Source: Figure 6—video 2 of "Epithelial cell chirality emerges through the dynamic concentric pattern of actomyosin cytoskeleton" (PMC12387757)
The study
The authors culture singly isolated Caco-2 cells (human colorectal carcinoma epithelial line) on coated glass, film the nucleus, cytoplasm and cytoskeleton, perturb actin and myosin with drugs or siRNA, and compare the observations with a physical model.

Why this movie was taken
It accompanies measurements of movement in different parts of the cell. One cell expressing Lifeact-mEmerald, a label for F-actin (grey), was treated with SMIFH2, an inhibitor of formins (actin polymerization regulators) that is not strictly specific. Frames are maximum intensity projections from a Zeiss LSM880 confocal microscope. Drawn overlays: yellow marks a piece of fluorescent debris (a dot, with a line that appears to be its track); white outlines the nucleus, with a straight white line across it. The printed clock runs from 0 to 56 min; about 29 distinct frames suggest roughly 2 min steps (inferred). Single panel; no scale bar.

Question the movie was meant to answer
How do the debris and the nucleus each move over time, if at all, and how do their movements compare?

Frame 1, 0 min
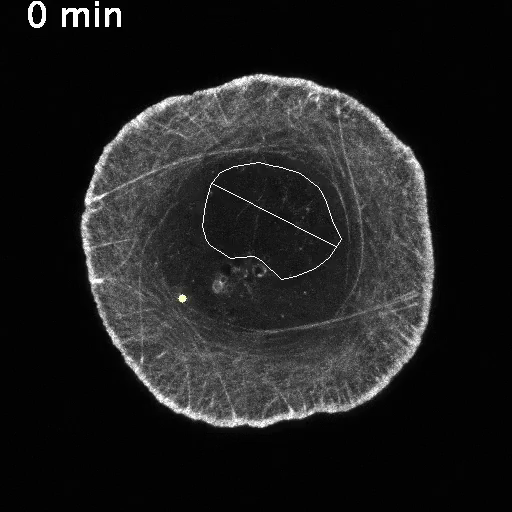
This is a single Caco-2 cell, spread on glass with no neighbours, so its actin organises without cell-cell junctions. At the edge, a dense F-actin rim labelled by Lifeact, probably a lamellipodial network, encircles the whole cell with no obvious front. Inside it lies a broad actin meshwork crossed by short radial bundles, most evident along the lower margin. Further in, long bundles curve around the actin-poor centre, and some run nearly tangentially out to the edge. That centre holds the nucleus, off-centre and indented beside a cluster of actin-ringed structures, probably vesicles or vacuoles.

In other adherent cells, edge polymerization and myosin contraction drive actin inward, while formins elongate radial fibres and myosin II gathers filaments into arcs. A swirling actomyosin network can drag cytoplasm and nucleus around with it. SMIFH2 should weaken formin-driven assembly but can also inhibit some myosins, so an effect would not prove a formin role.

Ordered bundles and an intact rim clearly persist in the drug. The line across the nucleus will report its rotation; the debris, at the boundary between meshwork and centre, will report local movement, though the projection hides its height. One frame cannot show whether either is moving.

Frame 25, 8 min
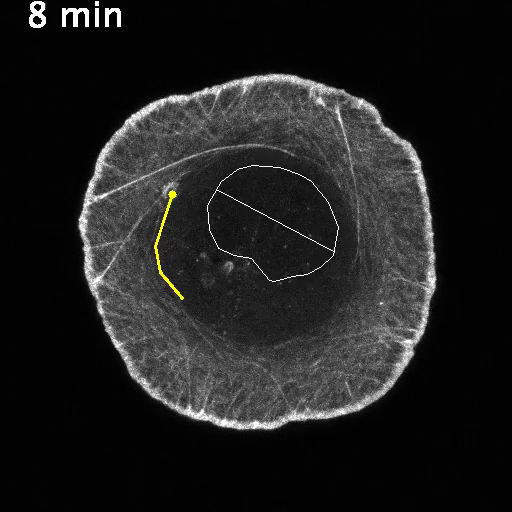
The cell is sustaining a clockwise flow around its centre (as viewed) that carries the debris but does not measurably turn the nucleus. The debris moves steadily along the inner border of the actin meshwork, covering roughly 65° of arc in 8 min, while the nuclear line keeps nearly the same angle and the notch still faces the vesicles. Nucleus and debris are therefore poorly coupled here; the debris may ride on a moving actomyosin cortex above or beside the nucleus, but its height is unknown.

The actin bundles lean the same way. Anchored at the edge, probably at adhesions, they trail clockwise at their inner ends, as if swept by the flow. A new one extends from a bright left-edge anchor towards the debris, while the long bundle at lower right lifts inward, shortens and disappears by about 6 min. Bundle assembly evidently continues in SMIFH2. The bundle's loss could be contraction, release or disassembly, because Lifeact does not report myosin activity, and this cell alone cannot show whether the drug slowed either movement.

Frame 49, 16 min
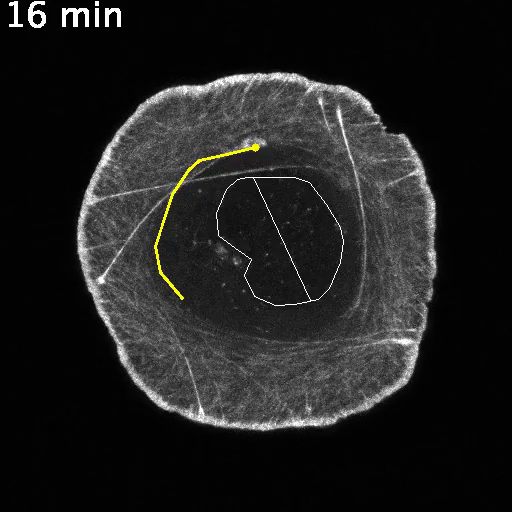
The nucleus has now joined the clockwise flow. Its line turns about 35–40° in 8 min, mostly after 10 min, while the debris advances roughly 55° about the cell centre. The earlier verdict of poor coupling therefore holds only for the first 8 min: the nucleus follows the debris in direction, but later and more slowly. Its notch swings round too, which supports true rotation, although the drawn outline changes shape.

The debris slows as it meets the long upper-left bundle, then passes to its outer side and speeds up. The bundle straightens and swings towards the nucleus, so the two may lie at different heights. Bundle anchors stay nearly fixed at the edge, so the interior turns without the whole cell spinning. The right-hand bundle now curves around the nucleus's lower flank, and a lower-left one trails clockwise from its anchor. Such bundles, or moving cytoplasm, might be transmitting drag to the nucleus. Assembly continues despite SMIFH2.

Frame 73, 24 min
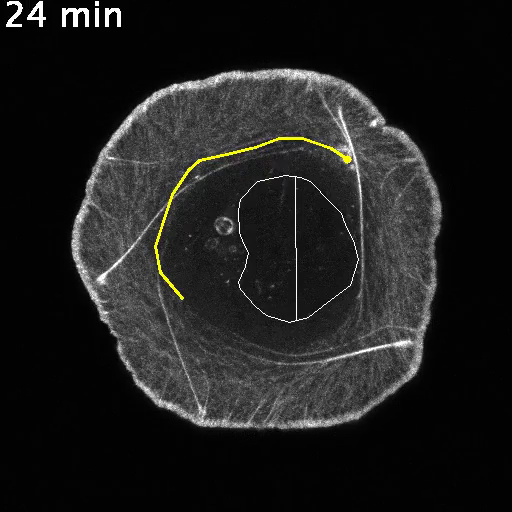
The cell keeps driving its interior clockwise, but nuclear coupling to the flow varies. The debris advances about 45° at a fairly even rate, somewhat slower than earlier. The nucleus turns about 25°, roughly 20° of it by 20 min, when it nearly matches the debris, and then slows sharply. Its notch swings from lower left to left, and the vesicles beside it swing the same way, supporting true rotation despite reshaping.

As it turns, the nucleus also shifts towards the long right-hand bundle. That bundle loses its curved lower end and lies close to the nuclear flank, so it might be resisting rotation, though the projection cannot show contact. The debris is reaching the same bundle.

The bundles keep turning over: the upper-left one shortens and vanishes, while those from the left-edge and lower-left anchors lengthen along the flow. Two upper-right bundles converge, probably by zippering, and the lower-right one brightens, suggesting filament recruitment. Anchors barely move, consistent with actomyosin flow dragging on fixed adhesions despite SMIFH2.

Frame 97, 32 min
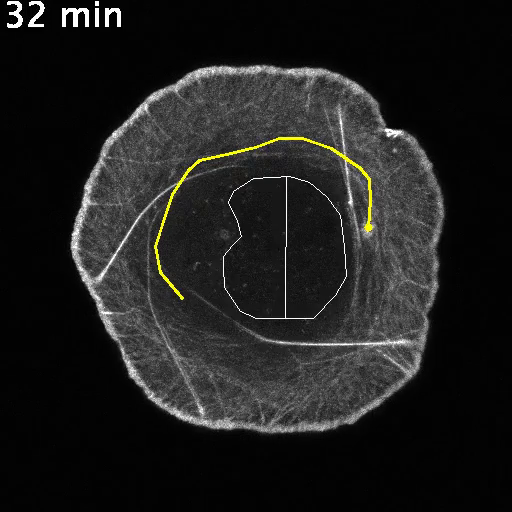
The flow continues around the cell centre, but the nucleus has stopped making net progress with it. The debris advances about 35° clockwise, slowing as it crosses to the outer side of the upper-right bundle by 28 min, then accelerating. The nuclear line tips forward by about 10° by 30 min, then returns almost to its starting angle. Its notch still shifts clockwise while the vesicle beside it stays in nearly the same place, so the notch's shift is probably reshaping rather than rotation.

The upper-right bundle's inner end swings across the drawn nuclear outline at 28 min, so it probably lies above or below the nucleus there. The bundle has shortened by 30 min, yet the nucleus then turns back, which weakens the idea that this bundle was its brake. Meanwhile the lower-right bundle sweeps inward and bends towards the nucleus, whose lower side flattens; it might now be pressing on or resisting the nucleus. Bundle remodelling therefore persists in SMIFH2, with uneven coupling between flow and nucleus.

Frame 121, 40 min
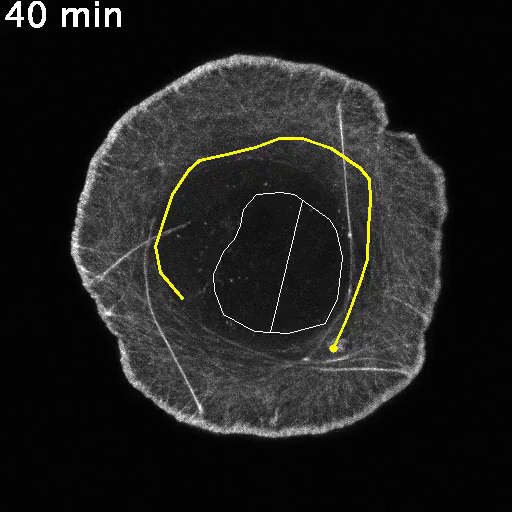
The cell's interior flow has picked up again, and the nucleus has resumed turning with it, but far more slowly. The debris advances about 65° clockwise at a fairly even rate, nearly twice its advance in the preceding 8 min, whereas the nuclear line turns about 13°, almost all of it by 38 min. The nuclear outline loses and regains its notch between frames, so the notch is a poor guide to rotation.

The lower-right bundle loses its curved inner arm by 34 min, and the remaining tip retracts toward the edge by 36 min. Its outer end then separates from the edge, and the fragment drifts clockwise, consistent with tension followed by loss of anchorage. The nucleus starts turning as this arm goes but stalls after it is gone, so the bundle cannot be the only brake. The left bundle straightens, swings toward the nucleus and shortens, while a bright spot on the upper-right bundle creeps downstream from its fixed anchor, probably as filaments assemble there despite SMIFH2.

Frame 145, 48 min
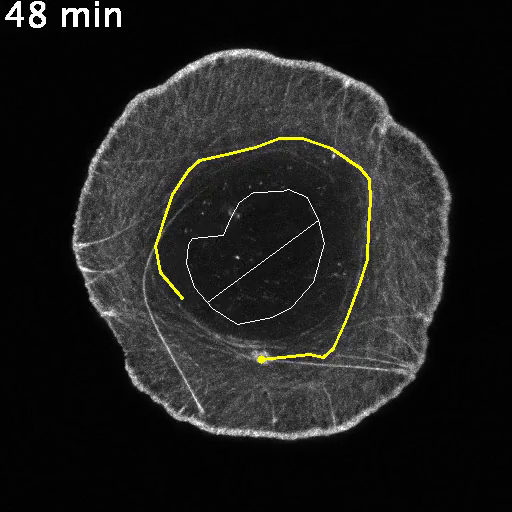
The cell's flow and nucleus now turn together, the closest match so far over a full interval. The nucleus rotates clockwise about 40° and the debris advances about 35° around the cell centre. Both are slow until 44 min, then speed up, with the nucleus gaining roughly 13° per frame. Good coupling is therefore possible in this cell, even though it was weak before.

The long upper-right bundle beside the nucleus collapses over the same period. Its bright spot, earlier creeping downstream, now retreats toward the edge as the bundle shortens and fades, and the nucleus shifts away from that side. Removing a lateral constraint might have freed the nucleus, but the debris also accelerates, so a faster flow throughout the interior could explain both.

Elsewhere, the left bundle retracts. Bundles from the lower-right anchor reach farther downstream, and the lower-left one extends around the inner border. Assembly and disassembly thus coexist in SMIFH2, with those two anchors almost stationary.

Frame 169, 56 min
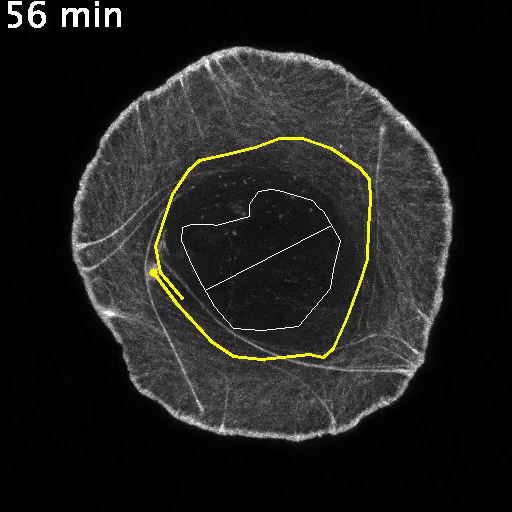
The cell's interior keeps circulating clockwise inside a non-turning edge, but the nucleus decouples again. The debris advances about 75° around the cell centre, about one and a half times as fast after 52 min, and regains its starting position at about 54 min, completing a full turn. The nuclear line tips back about 8° by 52 min, then turns forward about 17°, a net gain of only 9°. Over the movie, the nucleus makes roughly a third of a turn, and the vesicles beside its notch have swung round by a similar angle, so it truly rotates but follows the flow intermittently, with slippage.

A lower-right bundle now wraps around the nucleus's underside and left flank, while two left-hand bundles lengthen downstream from nearly fixed anchors. New short radial bundles appear at the upper-left edge. The old upper-right bundle dwindles to a faint remnant. Beside it a different bundle strengthens and lengthens from a bright anchor at the edge notch; the notch then fills in, leaving that anchor behind the advancing edge. SMIFH2 therefore did not abolish assembly or circulation here, but without an untreated comparison its effect on speed or coupling remains unknown.

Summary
This isolated Caco-2 cell circulates its interior clockwise (as viewed) inside a non-spinning edge. The debris, nucleus and neighbouring vesicles show the circulation; the outer actin meshwork, with its fixed bundles, shows no measurable sideways drift, and the inner meshwork changes too much in 2 min to follow. Lifeact-labelled bundles, held at the periphery probably by adhesions, trail downstream at their inner ends, as expected if actomyosin flow drags on fixed anchors. The debris circles continuously, completing a turn by about 54 min. The nucleus follows intermittently. It barely turns from 0 to 8 min, gains about 60° from 8 to 24 min, stalls until 32 min, creeps about 13° by 40 min, turns about 40° by 48 min, then gains only 9°.

Bundles assemble, bend, shorten and detach throughout. The upper-right bundle fades to a remnant after 40 min, while a separate one grows beside it from an anchor at the edge notch. Assembly and circulation therefore persist in SMIFH2.

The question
Both move clockwise, but unequally. The debris covers about 380° in 56 min (roughly 6.8° per min); the nucleus turns about 125° (roughly 2.2° per min), a third as fast. The debris always advances, whereas the nucleus pauses and occasionally tips back. They are nearly matched from 40 to 48 min and briefly from 16 to 20 min. The nucleus also shifts position and changes outline.

The movie answers the comparison clearly for this cell: the nuclear line at 0, 16, 32, 40 and 56 min and the closed debris track show it, and the vesicles beside the notch swing by about the same angle as the line. It only partly shows why they differ, because the projection hides debris height and hand-drawn outlines limit small angles. It cannot establish SMIFH2's effect. In the same paper's Video 1, an untreated cell's nucleus also turns clockwise, about 590° in 420 min (1.4° per min), so this treated nucleus is not slower than that one; but these are single cells, filmed differently. SMIFH2 can also inhibit non-muscle myosin 2A and myosin-driven actin flow [PMC8121067], so even a difference would not single out formins.

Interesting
1. Nuclear coupling is intermittent. Changing drag, nuclear shape or contact with bundles might cause the slippage. I am confident in the large pauses, less so in the 8–9° reversals. Three-dimensional imaging of labelled nuclei and actin, with laser cutting of neighbouring bundles, would test this.

2. Some anchors outlast their surroundings. The lower-left one stays almost fixed from 16 to 56 min while its bundle trails clockwise and the cell edge advances beyond it. Adhesions probably resist the flow and may tilt bundles in one direction. The fixation is clear; adhesion is inferred. Paxillin imaging and traction microscopy could test it, and filming many cells would show whether the direction is consistent.

3. The cell spreads by about 16% in area between 0 and 56 min, most obviously at its upper and right-hand edges, while its bright rim thins slightly and dims by roughly a fifth. Total Lifeact signal falls only about 3%, so bleaching alone is an unlikely explanation for the rim; the same actin may be spread over more area. Weaker contraction under SMIFH2 or ordinary spreading might drive it. I am sure of the spreading, not its cause. Vehicle controls and a membrane marker would help.

